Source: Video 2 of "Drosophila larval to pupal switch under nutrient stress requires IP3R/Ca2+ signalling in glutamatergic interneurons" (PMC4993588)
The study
The authors move early third-instar Drosophila larvae from normal food to a protein-deprived diet (sucrose and agar only) and test what the IP3 receptor, a channel that releases calcium from the endoplasmic reticulum (gene itpr), does in neurons.

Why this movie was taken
It is one of a pair, control and itpr mutant; this is the mutant, from larvae kept on the protein-deprived diet (18 h in the matching experiments). The brain is dissected out, embedded in agarose and bathed in saline. VGN6341-GAL4 drives the calcium sensor GCaMP6m (brighter when calcium rises) in glutamatergic neurons of the mid-ventral ganglion; the bright round spots are taken to be their cell bodies. Carbamylcholine (CCh), an agonist of muscarinic acetylcholine receptors, is added during the recording; a green flash marks the addition and is not a signal from the cells. Single panel, one confocal plane, 20x objective, one image every 4 s; printed clock 0 to 760 s. Intensity appears in false colour, apparently blue low to red high (no key shown). CCh dose for this recording and scale not given.

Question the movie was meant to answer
Does calcium in these neurons change after CCh is added, and if so in which cells, when and by how much?

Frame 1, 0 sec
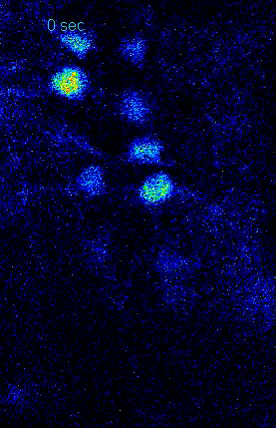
These glutamatergic neurons of the mid-ventral ganglion sit at rest, before the agonist, in a brain dissected from an itpr mutant larva kept without dietary protein. In such neurons, acetylcholine acting on Gq-coupled muscarinic receptors is known to activate phospholipase C. The IP3 this makes opens the IP3 receptor, calcium leaves the endoplasmic reticulum, and store depletion can then draw in more from outside. CCh will drive this pathway from its first step, asking how much calcium signal remains when the release channel is impaired. A response would not by itself prove store release, since excitation through the circuit could also open calcium channels in the membrane.

About seven cell bodies stand out in two loose rows, probably the two sides of a segmentally repeated group, with a few fainter ones farther along. GCaMP6m signal differs widely: one soma is much brighter than the rest, another is intermediate to high, and several are dim. This could reflect resting calcium, but sensor expression or depth relative to the confocal plane would look the same in one frame. Each neuron's later change must therefore be judged against its own baseline. Neurites are barely detectable, so the readout is essentially somatic.

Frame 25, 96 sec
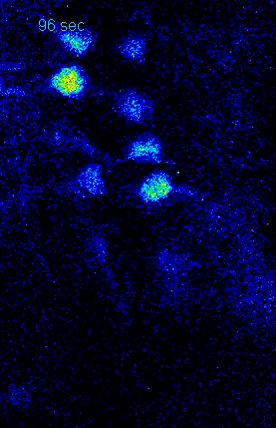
The neurons hold a steady resting calcium level over these 96 s. Each soma keeps its GCaMP6m signal within frame-to-frame flicker, and the ranking is unchanged, from the one very bright cell down to the dim ones. No flash marking CCh has appeared, so this is most likely still baseline, and the lack of change says nothing yet about the mutant IP3 receptor.

The steadiness does narrow one earlier uncertainty: the bright soma was not caught in a passing calcium transient. Its lasting lead fits greater sensor expression, a better position in the focal plane or a sustained higher resting calcium, which intensity alone cannot separate. No slow spontaneous waves or shared rises appear among the cells, although brief spike-driven transients could fall between images taken every 4 s. A faint process leaving the second-brightest soma, probably its primary neurite, also stays flat. A sustained rise after CCh should therefore stand out clearly.

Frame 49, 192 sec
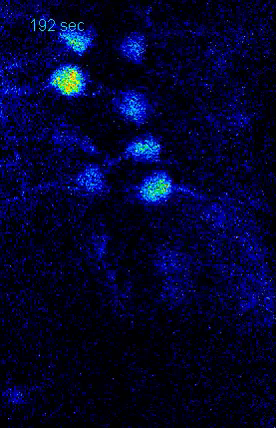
The neurons are still unstimulated, since no CCh flash has occurred by 192 s, and none shows a calcium transient. The ranking of bright and dim cells is the same and the brightest soma is flat. Calcium entry and leak are probably being balanced by pumps in the plasma membrane and endoplasmic reticulum. This movie alone cannot show whether the itpr mutation has shifted that resting level.

Beneath the flicker, a slow opposite drift has begun. The two dim neurons across the midline from the brightest cell gain about 10 to 15% on the display scale between about 96 and 192 s, while the second-brightest soma and the dimmer one opposite it lose 5 to 10%. Bleaching would lower all of them, and a circuit-wide calcium change would move them together, so the tissue is most likely tilting through the focal plane along the rows. Opposite changes in resting calcium are less likely. The baseline is therefore free of transients but not perfectly flat, and a later slow change of this size would need caution.

The primary neurite of the second-brightest soma is slightly easier to follow at 192 s while its soma dims, which again fits focus better than calcium spreading along the process.

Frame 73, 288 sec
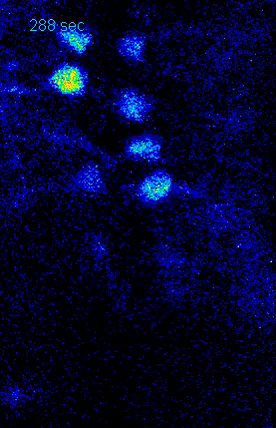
The neurons remain unstimulated through 288 s, as no CCh flash has occurred, and no soma shows a transient rise. This is the end of a baseline of almost five minutes.

The slow opposite drift continues. The second-brightest soma is now about 17% below its starting level on the display scale and its mirror partner about 15% below, while the two dim neurons across from the brightest cell have climbed by about a fifth to a third. The brightest neuron holds its level. Cells near each other would not bleach so unequally under the same illumination unless their sensor levels or depth differed, and bleaching cannot brighten the others. Neurons at one end of the group gain as those at the other end lose, and the whole group shifts sideways slightly, so tilt of the tissue through the focal plane is the simplest reading. The neurite of the second-brightest soma is no easier to follow than at 192 s.

Resting calcium could be falling in one pair and rising in other cells, but nothing in the recording separates that from focus. A muscarinic response will have to stand out from this drift by being fast, or by being shared among cells that now move apart.

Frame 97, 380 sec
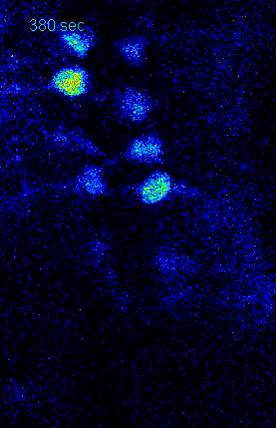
The neurons meet the muscarinic agonist in this interval and do not answer with a fast calcium rise. The flash marking CCh falls between the 300 and 304 s images. Over the next minute the brightest soma keeps its GCaMP6m level within a few percent, and no cell shows a peak. In the control recording of the pair, CCh is marked at the same time; its somata begin to rise within about 20 s, peak about 20 to 40 s after the flash and mostly reach about three to four times baseline on the same kind of display. That synchronous surge is missing here, as expected if IP3 is made but the mutant receptor releases too little calcium from the endoplasmic reticulum. Failed drug access or unresponsive cells could look the same.

The opposite drift of the baseline reverses at the addition. The second-brightest soma and its mirror partner turn upward, by about 10 to 15% at once and slightly more by 380 s, while the two dim neurons across from the brightest cell drop by a similar fraction. The change is already visible in the image just before the flash, and cells move in opposite directions, so adding fluid probably nudged the tissue in depth. The pair's gain only returns it towards its starting level, so it is weak evidence for a response.

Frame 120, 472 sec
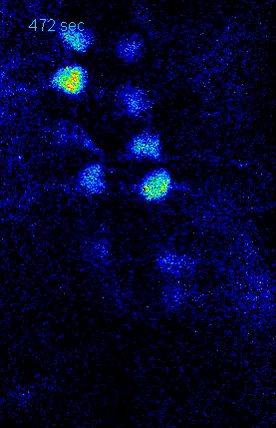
The neurons still show no surge 170 s after CCh, but a slow, unequal change is now clear. The second-brightest soma gains about 17% on the display scale from 380 to 472 s and its mirror partner about 14%, with a steady climb and no onset. Fainter neurons beyond the pair gain too. The two dim neurons across from the brightest cell lose about 10%, and the brightest soma itself is flat.

The second-brightest soma is now above its level at the start of the recording, so it is doing more than recovering from its earlier dimming. This could be slow, weak calcium entry or residual store release in one part of the group. However, the cells divide as they did before the agonist, with the direction reversed, and the whole group has shifted slightly. Continued tilt through the confocal plane therefore explains much of it.

Display saturation is not hiding a response, since even the brightest soma lies mostly below the top of the range and the dim neurons are far from it. A prompt muscarinic signal of the control's size would have been obvious, so impaired IP3 receptor release remains a good reading of its absence.

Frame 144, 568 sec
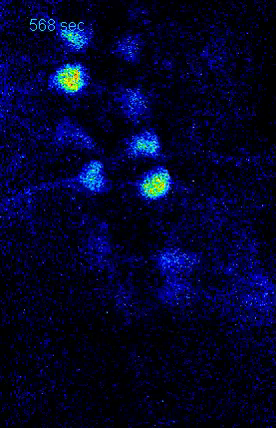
The neurons have now spent more than four minutes in CCh without a fast or synchronous calcium rise, while the slow divergence continues. From 472 to 568 s the second-brightest soma gains about 15% on the display scale and its mirror partner more than 20%. Both now exceed every level seen before the agonist, well beyond flicker. The fainter neurons beyond the pair also gain. The two dim neurons across from the brightest cell lose about a fifth, and the brightest soma is flat.

The mirror partner's primary neurite can now be followed outward, away from the midline, while the process of the second-brightest soma has faded. The two processes run in mirror directions, which supports reading the rows as left and right members of a repeated group. A neurite fading as its own soma brightens is hard to explain by calcium, and the group is again shifting sideways, so movement through the focal plane is clearly contributing.

A slow calcium rise may still add to it. The pair's gain since CCh is much larger than its loss in baseline, while the opposing cells' loss is only slightly larger than their earlier gain. Such a rise, over minutes, would fit slow entry or leak better than a burst of IP3-driven release.

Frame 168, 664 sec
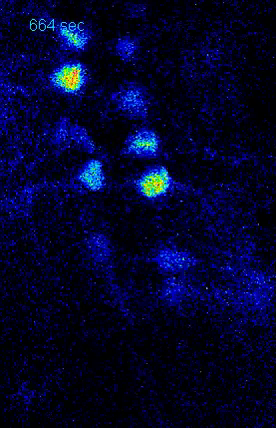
The neurons are six minutes into CCh by 664 s, and the pattern changes: the cells that had been moving apart begin to drift upward together. The brightest soma, flat until now, gains about 10% on the display scale from about 600 s. The dimming of the two neurons across from it stops near 580 s and partly reverses, and other cells of both rows creep up. The second-brightest soma still climbs, more slowly, while its mirror partner levels off near 610 s.

A change shared by cells on both sides of the midline is less easily explained by the simple tilt that made them diverge. It could be a slow calcium rise, through residual receptor function, entry across the membrane or failing extrusion. A movement that brings most of the group nearer the focal plane remains possible. Empty tissue does not brighten, so a raised detector background is not the cause.

Either way, the time course is wrong for the muscarinic surge seen in the control recording, which peaks within about 40 s and is already decaying minutes before this. The missing fast phase still fits poor IP3 receptor release. Failed drug access cannot be excluded, because no stimulus here shows that the cells can respond.

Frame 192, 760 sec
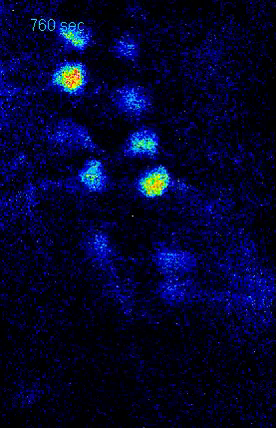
The neurons end the recording, more than seven and a half minutes after CCh, with most somata still creeping upward together. From 664 to 760 s the brightest soma gains another 10% or so on the display scale, the two dim neurons across from it gain about 15 to 25%, and the second-brightest gains about 7%. Its mirror partner stays level. The order of the brightest two cells holds. The final level is not the starting one: the brightest soma is up by about a fifth, the second-brightest by about 40% and its mirror partner by about half, while one of the dim neurons across from the brightest cell is still slightly below its start.

A faint neuron farther along the row brightens most in proportion, with its process clearest around 728 to 744 s. The process fades by 760 s while the soma stays above its 664 s level, so this is not a simple brief transient; a shift in focus could reveal both.

The late gain is shared but slow, which allows a gradual calcium rise, or tissue moving into the focal plane, without separating them. It is not the prompt muscarinic surge of the control recording, which never appeared here. Its absence fits impaired IP3 receptor release, with no strong membrane entry replacing it, although access of CCh and responsiveness of these cells were not tested.

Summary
CCh should activate muscarinic receptors and, through Gq and phospholipase C, make IP3, which opens the IP3 receptor to release calcium from the endoplasmic reticulum. In these itpr mutant neurons that release channel is impaired, while GCaMP6m reports whatever calcium still rises in the cell bodies. Before CCh the somata showed no transients, only a slow opposite drift: the second-brightest soma and its mirror partner dimmed while the dim neurons across from the brightest cell gained. CCh was added between 300 and 304 s. No fast rise followed, and the brightest soma stayed flat for about five minutes. The drift reversed at the addition, so that the mirror pair and fainter neurons beyond it climbed steadily while the opposing cells dimmed until about 580 s. From about 600 s most somata crept upward together, the brightest by about a fifth by 760 s. The early divergence looks largely like tissue tilting in depth; the late shared gain could be slow calcium or focus.

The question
The movie answers the main part. After CCh no neuron shows a prompt calcium surge: in the first minute the brightest soma stays within a few percent of its baseline, and the largest change in any cell is a gain of about a quarter, set against losses in others. In the control recording, also marked at 300 to 304 s, somata start to rise within about 20 s and peak 20 to 40 s after the flash, mostly at about three to four times baseline, some clipped at the top of the display; they then decay over one to several minutes. That control also drifts in its baseline, and the response is unmistakable over it. What does change here is slow: by 760 s the second-brightest soma is about 40% above its start, its mirror partner about 50% and the brightest about 20%, with no onset locked to CCh. These sizes are read from false colour without a key and are not ΔF/F. The missing fast phase fits impaired IP3 receptor release. In the same neuron population, knockdown of the IP3 receptor, STIM or Orai weakens calcium responses to amino acid withdrawal (PMC6246885), and mutant IP3 receptors also reduce store-operated entry in fly neurons (PMC5087660). With one brain of each genotype, and no proof that CCh reached these cells or that they could respond, the link to itpr is supported but not settled by the pair alone.

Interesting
First, the mirror pair rose after CCh by more than its earlier dimming, while the opposing cells lost only slightly more than they had gained. Tilt explains the opposite directions but perhaps not the whole rise, so weak residual release or slow entry may add to it. Confidence is low. Volumetric imaging with a calcium-insensitive red reference, with saline alone, CCh alone and CCh plus tetrodotoxin, would separate these.

Second, most somata on both sides gained together from about 600 s, about five minutes after CCh, when sideways movement was small. A delayed calcium rise is possible, as is movement into focus; I am confident only that the gain is shared. The same volumetric test, ending with ionomycin to show that the cells can respond, would tell.

Third, no repeated rises or waves were seen across the rows before or after CCh, although the isolated larval nervous system often produces fictive motor waves (PMC9018013). These neurons may lie outside such rhythms, or the preparation may be quiet. Confidence is moderate for slow events and low for brief ones. Faster imaging alongside labelled motor neurons, in control and mutant, would tell.

